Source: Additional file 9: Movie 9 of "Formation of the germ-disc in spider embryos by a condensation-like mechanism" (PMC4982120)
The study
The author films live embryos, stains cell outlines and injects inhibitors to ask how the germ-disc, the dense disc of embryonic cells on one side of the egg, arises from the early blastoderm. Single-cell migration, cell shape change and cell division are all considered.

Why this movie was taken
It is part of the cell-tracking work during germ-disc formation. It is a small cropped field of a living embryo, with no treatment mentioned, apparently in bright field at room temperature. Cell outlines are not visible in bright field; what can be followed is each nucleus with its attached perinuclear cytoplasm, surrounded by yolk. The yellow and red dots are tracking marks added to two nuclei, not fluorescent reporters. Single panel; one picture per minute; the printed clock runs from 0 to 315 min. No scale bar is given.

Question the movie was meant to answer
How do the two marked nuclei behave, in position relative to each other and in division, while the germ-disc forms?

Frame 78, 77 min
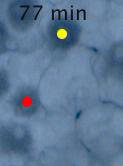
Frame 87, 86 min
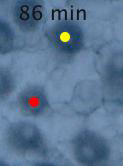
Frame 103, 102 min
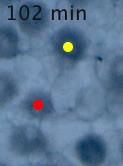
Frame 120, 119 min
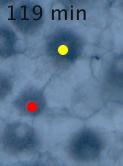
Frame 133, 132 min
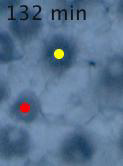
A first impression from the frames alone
The layer seems to sway sideways with a repeat of roughly 50-70 min while it condenses. Seen in the sampled frames: A and B reach one sideways extreme near 77-81, 126-135, about 180, 252 and 306-310 min. They swing back near 99-108, 162, 198-215 and 275 min. Both marks reverse at similar times and unmarked islands share several of the swings. The notes describe separate sideways turns and returns but not a recurring rhythm. Inference: slow rhythmic contraction of the layer, yolk flow beneath it, or rocking of the whole egg could cause this. A rhythm of this length could also pace the stepwise condensation. Few cycles are visible, the sheets are coarsely sampled, and stage drift or recentring is possible.

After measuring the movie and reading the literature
Spider embryo surface sways, but rhythm is unproven
In one film of a spider embryo gathering its cells into a disc, the visible patch of surface shifts sideways and back several times; some of these shifts are too uneven across the patch to be microscope drift alone, but neither a regular rhythm nor its cause is shown, and three other films did not repeat it.

What could not be tested comes first. This small crop holds no shell or fixed object, so movement of the embryo cannot be fully separated from movement of the microscope, and no other untreated embryo was filmed at one picture per minute.

As the spider embryo condenses towards its germ-disc, the patch around the two marked nuclei shifts sideways and back. Hiding the marks and clock and registering the picture gives the same swings, with turning points near those the first reader listed and a mean repeat of 57 min.

The movie holds a partial control. The picture shakes along y every 5.6 min, equally in all four quarters, as instrument motion should. The slow sway is less even: over the whole film the lower half moves more than the upper half. Swing by swing, that holds clearly in 4 of 11; in 5 the halves agree within about 11%, and in 2 the upper half moves more. Drift alone therefore cannot explain those four, but might explain much of the rest. Condensation strain added to drift is also possible. One near-rigid jump, at frame 173-174, makes up about half of the reversal near 180 min.

The rhythm is weak. Intervals run from 45 to 74 min. Random drift matches the power concentration in 4% of runs after allowing for axis and band, but in 10% for the x axis in the claimed window, and 12% of random tracks with enough swings are as regular.

None of three other movies has a 55-min peak. One first-pass test, Movie 5 in x, showed excess slow power near 73 min (uncorrected p=0.012 among six tests). That embryo was treated with cytochalasin, and its motion was a fraction of a pixel. The main movie thinned to 10 min keeps its peak, and an added 2-px sway is recovered, though a smaller local sway could be missed. Movies 7 and 8 do show slow irregular shifts while the background corner moves little.

The best reading, an inference at about 50%, is irregular shifting of the surface layer or embryo in its shell. The 78-87 min swing is strongest low in the field as an island comes into view there. The distance between marked nuclei correlates with the sway (r=-0.50), but nothing shows that it paces condensation.

The paper uses this movie only for nuclei approaching without division. The nearest opened result is a spider egg that appears to contract during early divisions. I found no report of this sway.

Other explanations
1) Stage or thermal drift with condensation strain on top, about 30%: for, 90% common motion, 5 of 11 swings nearly uniform, known instrument jitter and frame-173 jump, near-unit slopes after 200 min (0.84-1.17), and y motion in the same band is rigid within error in 3 of 4 quadrants or more. Against, 4 of 11 uneven swings, bottom-minus-top follows the sway (r=0.86), and the quick jitter is almost absent in x. 2) Slow rhythm of contraction or yolk flow, about 8%: for, search-corrected p=0.04, A-B distance correlates with sway, r=-0.50, and local divergence r=-0.67. Against, 0 of 3 other movies, p=0.10 in the claimed window, uneven intervals; the correlations may be shared slow trends. Myosin inhibition untested. 3) Division-linked heaving, about 12%: asynchronous divisions make Cupiennius eggs appear to contract; against, most Parasteatoda cells divide once in the roughly 6 h of disc formation; divisions were not counted here. 4) Focus or brightness change as main cause: little support (r=0.06, -0.26).

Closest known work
Nearest opened: PMC3141654 (passages), Cupiennius: during asynchronous early divisions the egg appears to contract, then this subsides. Same: whole-egg movement in an early spider embryo. Different: before blastopore formation, no germ-disc, no sideways sway or period in the passages. PMC9259616 (passages): cricket nuclei alternate fast and slow with division, not moved by a common flow; here the patch moves together. PMC8982894 (passages): contraction waves of 80-200 s, far faster. PMC11355451 (abstract only): stage jitter and drift, same kind as the 5.6-min jitter. PMC4982120 (source, opened): no sway. Left as new: an uneven back-and-forth shift of the surface in one embryo during disc formation; cause and rhythm open.

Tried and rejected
Hand-marking error; duplicate frames; focus or brightness as main cause; pure drift for all swings (4 of 11 uneven). First-pass rhythm p-values of 0.001-0.005 were withdrawn after better nulls. My earlier wording that the whole sway is not drift was narrowed to 4 of 11 swings. Neighbouring embryos as landmarks were dropped because they move.

